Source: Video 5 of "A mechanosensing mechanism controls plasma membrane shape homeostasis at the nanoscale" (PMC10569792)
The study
The authors grow fibroblasts on a fibronectin-coated elastic PDMS membrane, apply 5% equibiaxial stretch for 3 min, release it (which compresses the cell), and film the plasma membrane and chosen proteins. One protein is IRSp53, an I-BAR protein that binds curved membrane.

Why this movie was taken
It belongs to a series testing IRSp53 mutants. The cell is a mouse embryonic fibroblast from an IRSp53-null line with untagged IRSp53 put back, also overexpressing a GFP-tagged mutant. The frames are labelled 4KE-IBAR-GFP (charged lysines of the I-BAR domain replaced, expected to weaken membrane binding); the published caption instead says I268N (CRIB domain mutant), so the mutant is uncertain, with the label favouring 4KE. Top: mCherry-membrane marker. Middle: GFP mutant. Bottom: merge (magenta membrane, green mutant). Right: the red-boxed area magnified. Live fluorescence, 60x objective, one image every 3 s. The printed clock runs from 00:00 to 09:00 min, with the stage labelled (Relaxed at the start, Release at the end). No scale bar.

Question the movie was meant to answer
How do the membrane and mutant IRSp53 signals behave before, during and after stretch?

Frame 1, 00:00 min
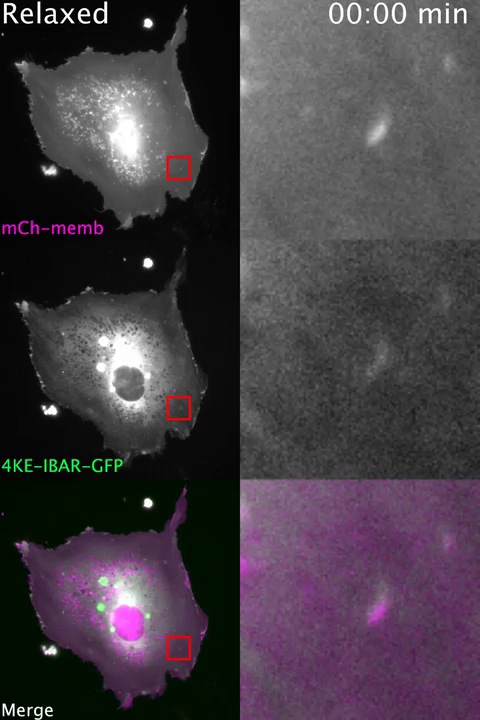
This fibroblast has to fit its plasma membrane, which can stretch only a few percent before it ruptures, to a substrate whose area is about to change. In similar fibroblasts, stretch is met by flattening ruffles, and release folds the surplus into small reservoirs that the cell resorbs within about 2 min (PMC4490354). The I-BAR domain of IRSp53 binds outward-bulging membrane, and its other domains link to Cdc42, Rac and actin regulators. A companion movie carries the I268N label, so the captions appear shifted by one place and this mutant is most likely 4KE. It asks whether IRSp53 can gather at folds without those lysines; untagged wild-type IRSp53 is also present and could dimerise with it.

At rest, the cell is well spread, with a thin tail-like extension. The membrane marker labels a fairly even surface, ruffles at the edge, and puncta and a dense mass near the nucleus, probably endosomes and Golgi. The mutant is mostly cytosolic, but it also lines the margin as a row of bright spots. It reaches about 2.3 times its level in the adjoining cytoplasm there, against 1.7 for membrane, although the edge is thin, so it is probably recruited to edge folds. A few round bright bodies may be aggregates. In the magnified area, one elongated membrane spot, a fold or a vesicle, carries mutant along one side.

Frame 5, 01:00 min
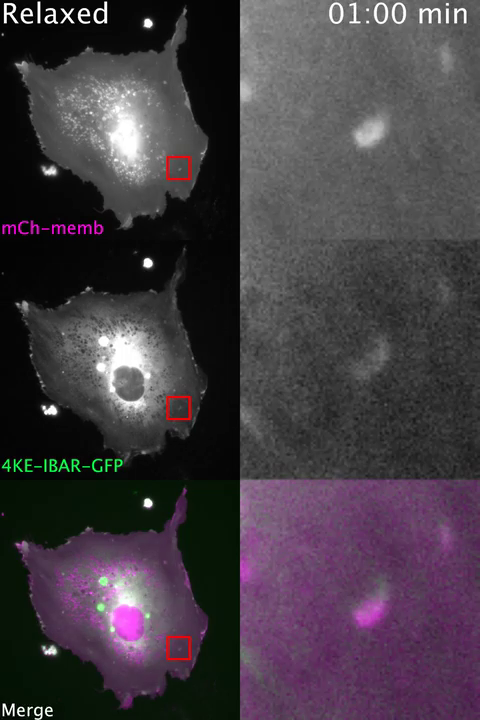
The cell is holding a steady resting state: over this unstretched minute its area changes by only about 0.1%, its thin extension and perinuclear membrane stores barely change, and the mutant keeps both its cytosolic pool and its row of bright spots along the margin. Any larger, abrupt change at stretch or release can therefore be judged against a quiet baseline.

The bright membrane spot in the magnified area stays in place but becomes broader and rounder. A persistent fold changing shape or a membrane compartment tumbling beneath the surface could both do this, and the signal cannot tell them apart. Since it predates any stretch, it should not be counted later as a compression-made bud.

The mutant is clearly raised at this spot, mostly along one side, by nearly as large a fraction of its surroundings as the membrane marker is. That could be binding, help from wild-type IRSp53 or simply locally thicker cytoplasm. The offset may reflect imperfect alignment or timing between channels, so it is not good evidence that the mutant senses curvature.

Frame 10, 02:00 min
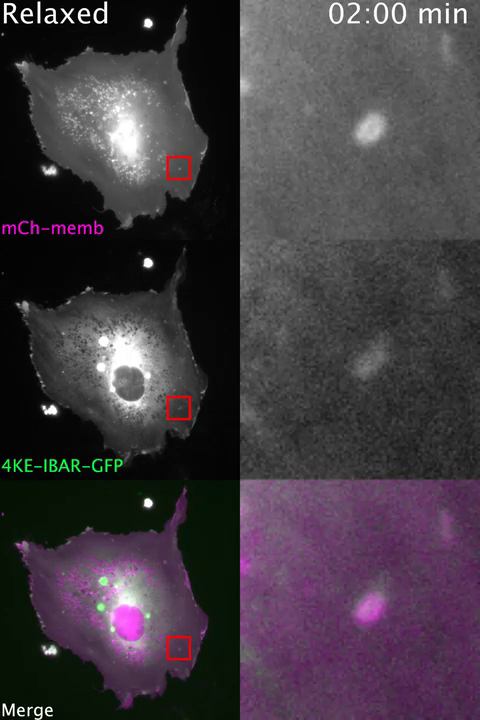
The cell remains at mechanical rest. After a second unstretched minute its spread shape, thin extension, perinuclear membrane stores and mutant-rich margin are essentially unchanged, with no sign of new folds forming across the flat surface.

The membrane structure in the magnified area persists as a more compact oval, so it is long-lived but still changing shape. The mutant beside it has gone from a crescent along one edge to a stronger patch that overlaps it more fully. Its signal there is now about double its surroundings, the same proportion as the membrane marker. Because the offset has changed, a fixed misalignment between channels is a less likely explanation, although movement between the two exposures still could be. A fainter streak nearby also shows a slight rise in both channels. A fold holding extra membrane and cytoplasm together could raise both signals equally, and so could recruitment, perhaps through wild-type IRSp53. The margin, where mutant exceeds membrane although the cell is thin, favours some recruitment. Mutant is therefore present at membrane structures before any stretch.

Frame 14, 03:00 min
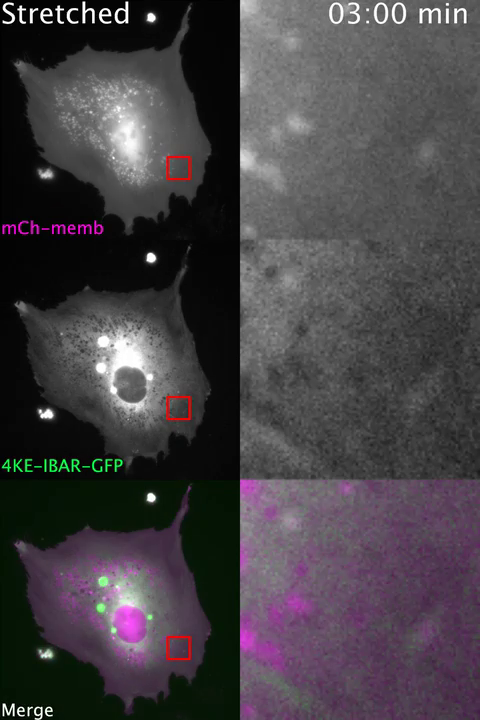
The stretched substrate has pulled the fibroblast's interior out by about 5% in one direction and 4% in the other, and the cell meets the extra area partly by opening surface folds. Its outline grows by only about 4% in area, less than half of what the interior strain would give. The margin must therefore have slipped or drawn back, as the more scalloped lower edge between probable adhesions also suggests. Most bright ruffles along the margin and thin extension have vanished.

In the magnified area, the resting bright structure has almost gone. A faint spot lies close to where the stretch should have carried it, so it probably flattened. The brighter puncta now near the nuclear side fit pre-existing membrane stores carried into view, not new buds. At least one stays bright, which favours a surface fold over a vesicle for the dimmed structure, although a focus shift or turnover could contribute.

The mutant loses most of its edge spots along with the ruffles, as expected if it sits on folds that tension has opened. It remains bright at the corner of the cell opposite the magnified area and in the thin extension, and is only faintly raised at the remnant.

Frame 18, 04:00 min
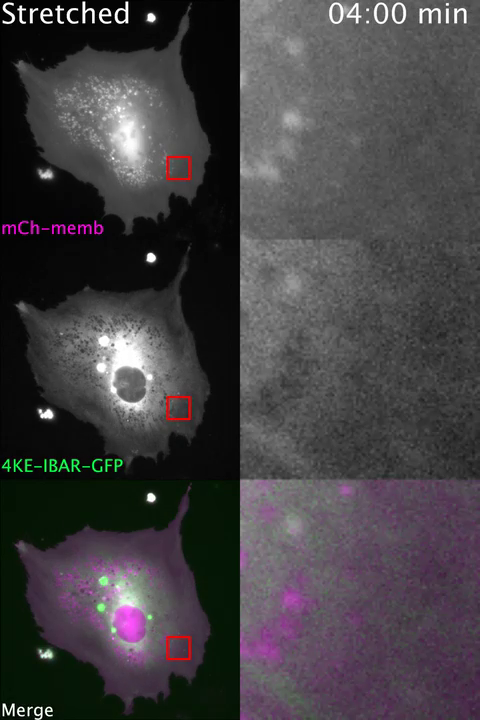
The fibroblast is holding the stretched state: its outline, scalloped lower margin and thin extension barely change over this minute, with no return of edge ruffles. Most of the area adjustment was therefore complete soon after stretch, and the adhesions still hold. The last folds are still giving way slowly: at the cell corner opposite the magnified area, where mutant-rich membrane survived the stretch, both signals dim by about a tenth.

In the magnified area, the faint remnant of the resting structure has now vanished, along with the slight mutant signal over it. This fits a fold finishing its flattening under sustained tension, although a vesicle leaving focus could look the same.

The puncta toward the nucleus shift and change shape, and most remain free of mutant signal, as expected for mobile endosomes that displace cytosol. One further punctum carries both membrane and mutant signal throughout the minute, so such overlap can persist under stretch without compression. It may be a residual fold or a mutant-containing compartment. Otherwise the mutant remains mainly cytosolic, with no visible recruitment to the flat membrane.

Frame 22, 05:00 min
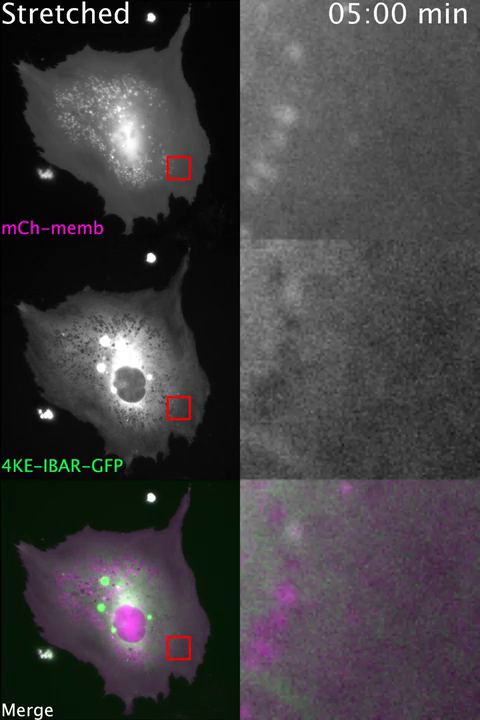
The fibroblast keeps its stretched shape while the last folds at its margin flatten. After about two minutes of strain its outline, scalloped lower margin and thin extension are unchanged, and edge ruffles have not returned. The bright corner opposite the magnified area, which still held extra membrane and mutant at 04:00, has faded to near the level of its surroundings in both channels, and the mutant has also dimmed along the extension. Tension therefore appears to keep drawing on edge reserves for minutes, and the mutant goes as they go.

The flat membrane in the magnified area stays smooth where the resting structure disappeared.

The puncta toward the nucleus keep moving. One loose cluster has separated into more distinct spots, and neighbours shift in different directions, which fits endosomes moving independently rather than whole-cell drift. One sits in a clearer dark gap in the mutant signal, as expected for an organelle displacing cytosol. The punctum carrying both signals persists but has moved slightly, and its mutant signal is a little fainter and more drawn out. A mobile mutant-containing compartment or a changing fold could explain this.

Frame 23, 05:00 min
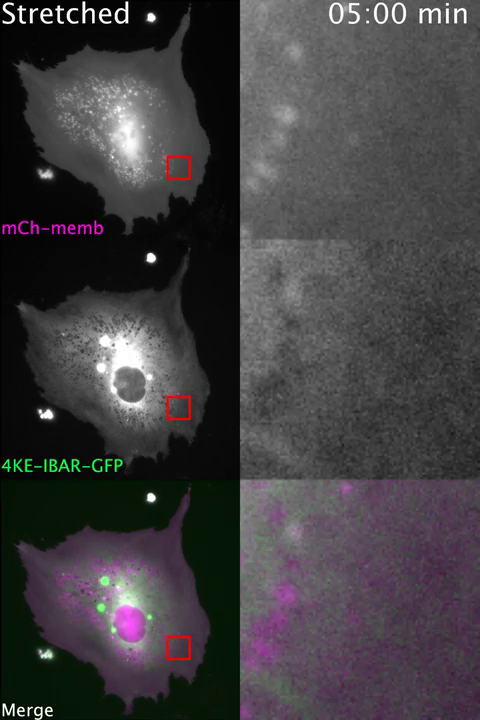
The cell shows no new behaviour here: the clock still reads 05:00, and even the mobile puncta toward the nucleus, which had shifted over the previous minute, sit in exactly the same places. This is the same moment of the stretched state shown again, so it adds no evidence that the stretched fibroblast is stable or that its endosomes have stopped moving.

The fibroblast therefore remains as described, with smooth flat membrane in the magnified area, most puncta lacking mutant signal and one carrying both signals. Whether the mutant gathers at compression-made folds is still untested, because release has not yet happened.

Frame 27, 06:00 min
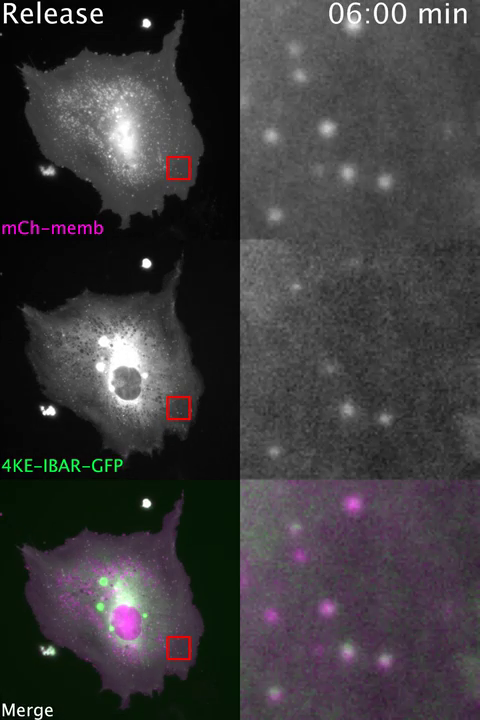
Release has compressed the fibroblast, and the plasma membrane appears to be storing its surplus area as small, discrete folds. The cell's outline has shrunk by about 8%, to 4% below its resting area, so the margin that slipped under stretch has not been regained. Across the flat surface outside the magnified area, distinct membrane spots rise from about 10 to 90. Within it, several compact spots occupy membrane that was flat under stretch. Most are probably compression-made buds, but some toward the nucleus could be endosomes carried back into view.

The mutant is now raised at several of these sites: about four clearly and others faintly or not at all. Over the cell as a whole, its local signal at the spots averages about twice that just beside them. It does not track membrane brightness: one dim membrane spot carries clear mutant signal, while two bright ones carry little. That weakens the earlier idea that mutant signal simply follows folded membrane, though cytosol filling outward buds could contribute. Residual binding, its other domains or dimerisation with wild-type IRSp53 might explain the enrichment. In epithelial cells a 4K-mutated I-BAR form still reaches the apical surface, but more diffusely than wild type (PMC7360740). Most mutant remains cytosolic.

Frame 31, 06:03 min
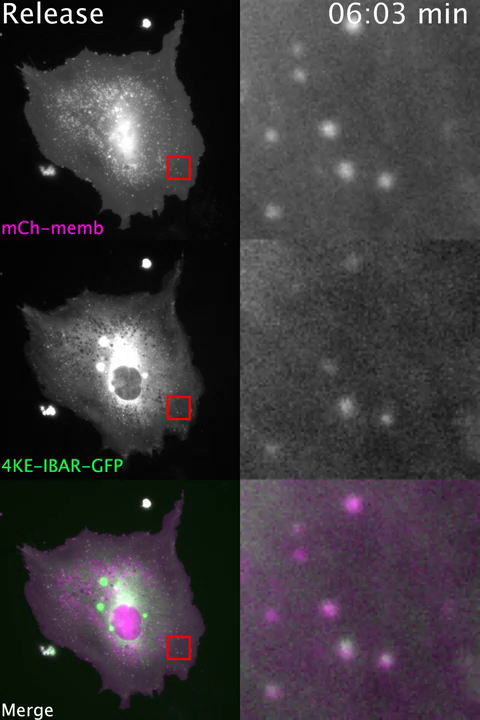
The compressed fibroblast keeps nearly all its membrane spots over these three seconds, but the mutant's hold on them is uneven. Spot number across the flat surface is unchanged, so the surplus area is not flattening out at once. The recoil appears complete, and the outline is already creeping outward by about 0.5%. One very faint membrane spot is no longer distinct; it may have flattened or merged with its neighbour.

The mutant stays clearly raised at the two strongest sites, strengthens slightly at the bright fold toward the thin extension, and stays faint at others. It fades at the lower spot near the nuclear side and is lost from the dim membrane spot that carried it, although membrane remains at both. Opposite changes at different folds in the same image suggest brief, weak binding at some, or fold necks and contents changing quickly. However, membrane signal at that dim spot also falls slightly, as does nearby cytosolic mutant, so a small focus change could contribute. That dim spot was my main example of mutant enrichment independent of membrane amount, so the argument now rests more on bright membrane spots that carry little mutant.

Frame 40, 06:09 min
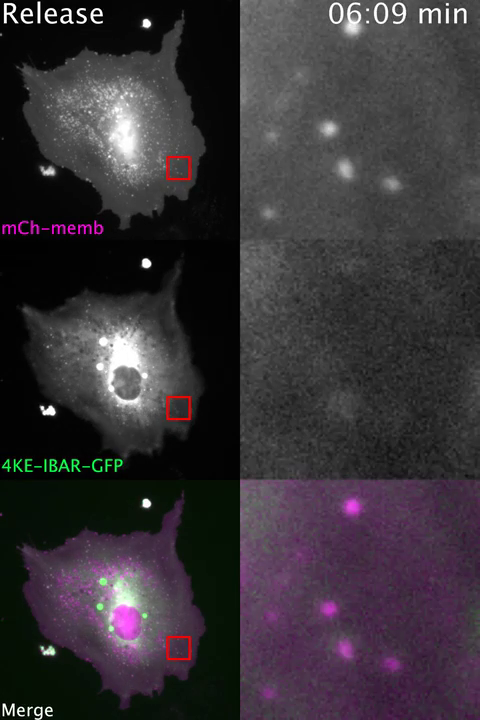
The compressed fibroblast is starting to lose some of its smaller membrane folds while its margin spreads outward again. Within nine seconds of release the outline has regained about 1% of its area, most visibly as a bulge beside the magnified area. Spreading could take up part of the stored surplus. Of the paired spots toward the nucleus, one disappears and its partner fades within about three seconds, and two other weak spots also dim. The brightest remain compact, though one drifts slightly toward the cell edge, elongates and loses about a fifth of its signal. The faint folds are probably flattening back into the surface, although pinching off or moving out of focus could look similar.

The mutant's enrichment weakens gradually at first, then falls abruptly: by 06:09 only a broad, faint patch remains at its strongest site. This could mean that it leaves before the membrane flattens, as expected for weak, transient binding. However, the mutant signal also blurs along the cell margin and around organelles while the membrane spots stay sharp, so defocus in that channel probably explains much of the loss. The same problem makes the earlier suggestion of brief binding less secure; whether sharp mutant spots return will help decide.

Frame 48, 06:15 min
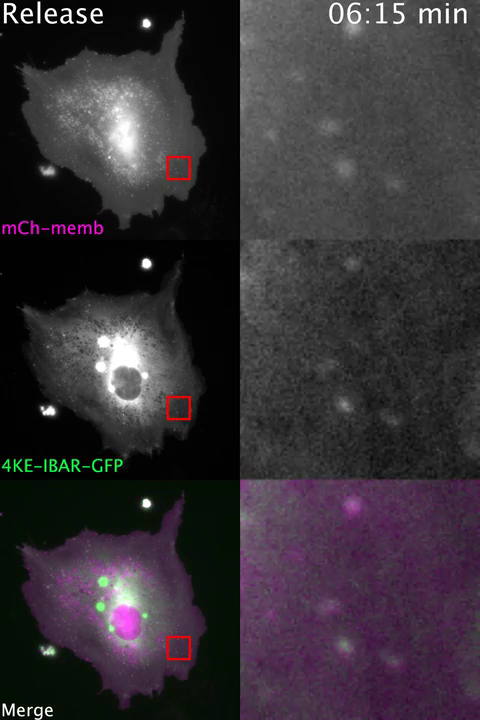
The mutant is still associated with several compression-made folds. Clear spots return at three membrane sites by 06:12, including a streak that matches the elongated fold nearest the cell edge. By 06:15 the middle site is sharp again and the others are weaker. Organelle gaps in the cytosolic mutant sharpen too, so the loss at 06:09 was mostly defocus, and the brief binding suggested earlier is no longer supported.

The brightest membrane spot, toward the thin extension, again carries a distinct mutant spot after showing almost none at 06:09. This weakens my argument that bright folds can lack mutant: focus alone may have hidden it. Weak binding, partnership with wild-type IRSp53 or cytosol filling outward buds all remain possible.

The larger folds in the magnified area are also starting to shrink. At 06:12, with the membrane channel still sharp, three of them have lost about 15–30% of their signal in three seconds, most at the elongated fold, while the brightest holds. Gradual flattening fits this. At 06:15 all fade together as perinuclear puncta blur across the cell, so defocus explains most of that further dimming. Meanwhile the outline keeps expanding, so spreading may be using the released membrane.

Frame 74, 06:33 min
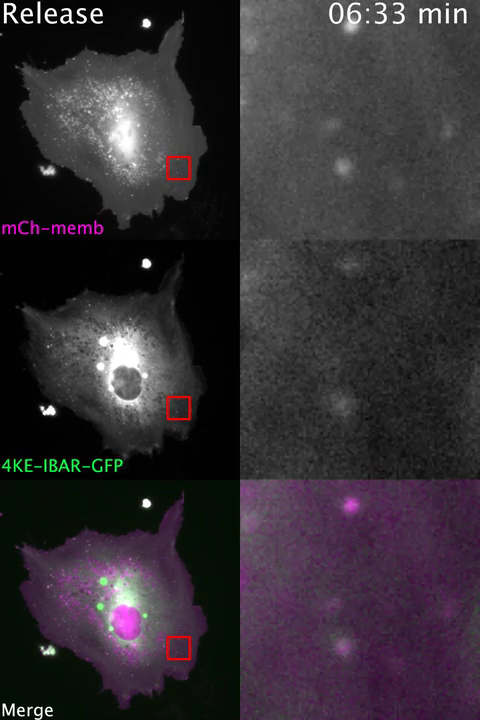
The fibroblast is now draining its compression-made folds while it spreads back out. About half a minute after release, the spots across its flat surface have fallen by roughly 40%, and the outline has regained nearly 3% of its area, mainly as thin sheets beside the magnified area, along the opposite margin and along the thin extension. Spreading and fold flattening therefore overlap in time, so part of the stored membrane may feed the growing edge.

In the magnified area, the fold nearest the cell edge fades from about 06:24 and is almost gone by 06:33, and a weaker one on the nuclear side dims too. Membrane focus has largely recovered since 06:18, so this loss is probably real: either flattening or buds moving away or pinching off. A spot closer to the edge, faint just after release, brightens again with little mutant, so fold loss is not the only change.

The mutant fades at the two weakening sites roughly in step with the membrane. It stays at one strong fold as a broader, dimmer spot, suggesting slight defocus, which limits judgement of order. The brightest fold carries less mutant than its dimmer neighbour in the same images. This partly restores the argument that mutant level does not simply follow membrane brightness, although bud height and neck shape could differ.

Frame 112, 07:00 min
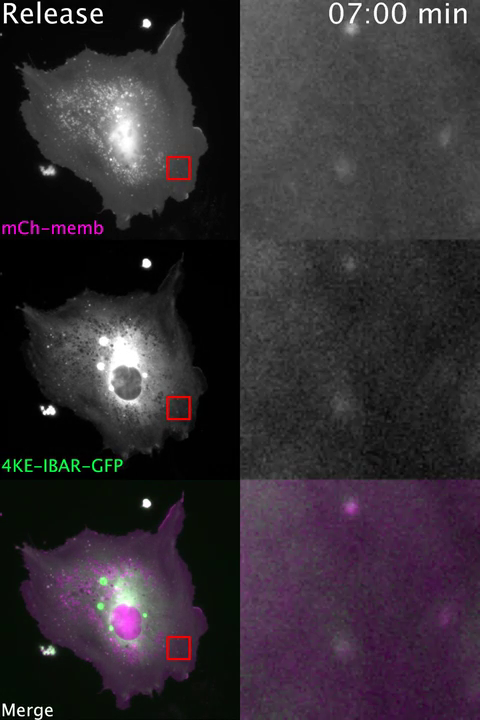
The compressed fibroblast is shrinking its remaining folds as membrane ruffling returns at its edge. Its outline, still creeping outward, is now within about 1% of its resting area, so most of the spreading is over. In the magnified area, the membrane signal at the strong lower fold has halved and the faint fold above it has disappeared; the brightest fold, toward the thin extension, has lost nearly a third. The fold nearer the edge has become a brighter streak, so defocus alone cannot explain the losses. Gradual flattening is the likelier cause, with inward movement or pinching off still possible. From about 06:48, bright membrane lines appear along the nearby margin and the thin extension, probably actin-driven ruffles, which could take up some of the slack. The mutant does not rise with the ruffle on the nearby margin.

The mutant stays at the lower fold, sharp until about 06:54, so it loses less signal than the membrane does. A faint trace also outlasts membrane at the vanished fold. A compact mutant spot persists at the fold toward the extension, while the growing streak carries little. Lingering binding or residual cortex-associated mutant could explain this; the images cannot separate them.

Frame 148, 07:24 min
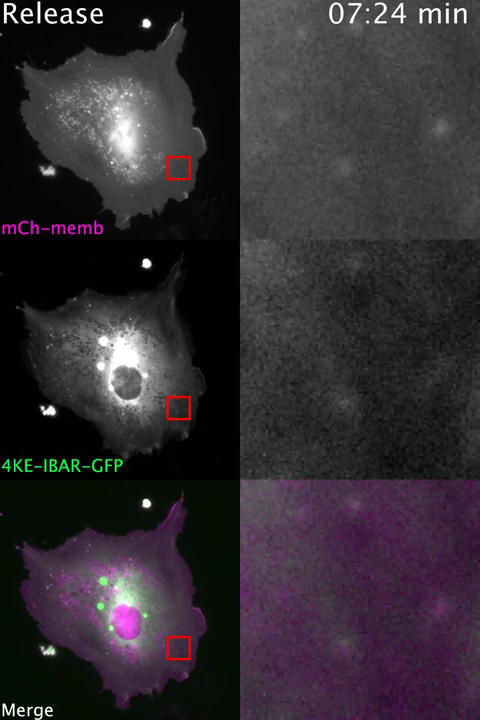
The fibroblast is now losing the strongest of its compression-made folds, the one toward the thin extension. Its membrane signal falls steadily through this interval, by about a third by 07:12 and two thirds by 07:24, leaving only a faint spot. The fold nearer the edge brightens to about 07:09 and stays compact in the same images, so defocus is an unlikely cause. Gradual flattening fits best, although pinching off or inward movement remains possible. The lower fold dims only slightly, and the edge streak becomes rounder and shifts slightly, so each fold runs its own course. Meanwhile a bright membrane line lengthens along the nearby bulging margin, probably a growing ruffle, without a matching rise in mutant.

The mutant dims at all folds together around 07:12–07:18 and recovers by 07:21, so that dip is probably focus. At the fading fold it is then about as strong, relative to its surroundings, as the membrane spot that remains. The mutant also persists at the lower fold, while the brighter edge fold carries only a faint haze. Mutant level therefore still does not follow membrane amount, and at older folds it may linger with underlying cortex. With signals this weak, the order of loss is tentative.

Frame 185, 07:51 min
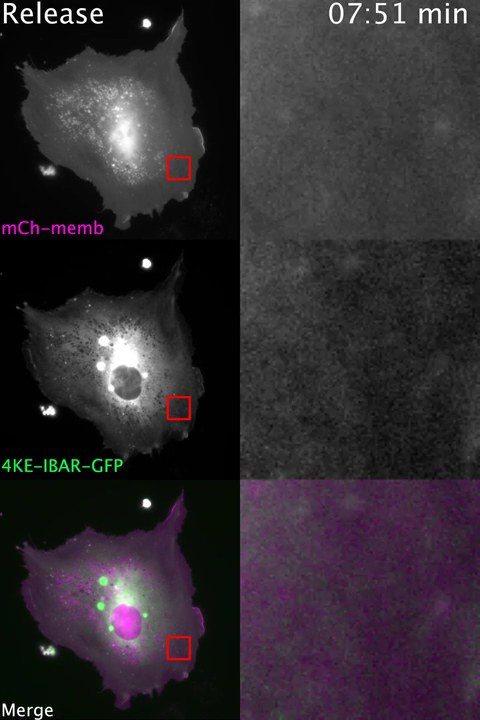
The fibroblast has now cleared most of its compression-made folds, leaving the magnified membrane almost as smooth as it was under stretch, just under two minutes after release. Across the rest of the flat surface, spots are down to about a third of their number at release. The lower fold's membrane signal fades into the background by about 07:45, while the fold nearer the edge dims more slowly and remains as a faint spot. Gradual flattening still fits best, though buds leaving the surface could look similar. The cell outline hardly changes, so this last clearing proceeds after the cell has already respread to its resting area.

At the lower fold, the mutant remains distinct until about 07:36, when the membrane signal is already weak, then fades by 07:45. Two faint mutant spots toward the extension are visible by 07:42, so defocus alone is unlikely to explain this loss. Both lie over membrane spots that are themselves just above background. Mutant therefore holds on at shrinking folds, probably with cortical actin or other partners, but the images do not show that it outlasts them completely. Different detection limits in the two channels could exaggerate any delay.

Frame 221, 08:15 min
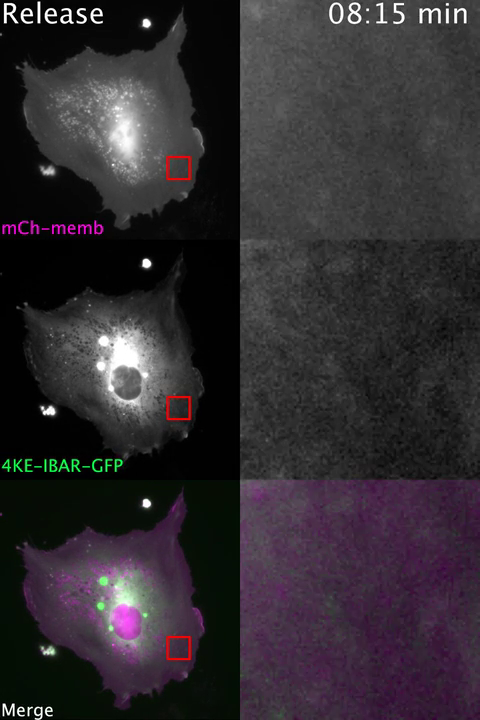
The fibroblast has nearly finished clearing compression-made folds from the magnified area, a little over two minutes after release, while its margin turns to ruffling. The last clear fold, nearest the cell edge, stays as a faint membrane spot until about 08:03, then sinks almost into the even surface. One faint, fixed membrane spot without mutant remains on the nuclear side, probably an endosome. The cell outline hardly changes in this interval. Respreading by about 4% in the first minute after release had already taken up some of the surplus, and local flattening or internalisation probably dealt with the rest.

From about 07:57 a new ruffle brightens on the margin opposite the magnified area, and the one on the nearby bulge brightens slightly. Mutant now begins to rise along the bulge, about a minute after the membrane ruffle there formed. Late recruitment could do this, but so could the sheet thickening.

In the magnified area the mutant shows mainly broad, weak patches. Averaging this interval still reveals the two mutant spots toward the extension, each with a weak membrane spot beneath it. Some mutant therefore stays with the last traces of folds.

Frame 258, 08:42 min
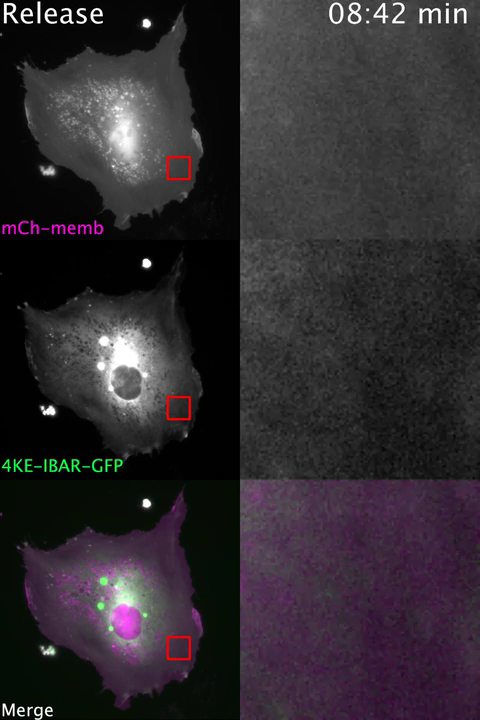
The fibroblast's surface has returned to a nearly smooth state about two and a half minutes after release, while its margin is increasingly active. In the magnified area, two faint membrane spots show on the side toward the cell edge at about 08:27, one with a slight mutant haze, and are gone by 08:33. A fold not yet fully flattened, a brief new one or a small focus change could explain them.

The ruffle along the bulging margin broadens from a thin line into a wider band, and the bulge draws in slightly. The protruding membrane is probably folding back over the cell, as actin-driven ruffles commonly do. The ruffle on the opposite margin strengthens over the same period, so this is activity of the cell edge in general, outside the magnified area, and need not be where the compression surplus went.

Most mutant stays cytosolic, but it strengthens in both ruffles and in bright spots along the margin, as it was arranged before stretch. In the magnified area the mutant spots toward the extension fade to near background by about 08:40. One small spot on the nuclear side has no matching membrane signal and may be a small aggregate.

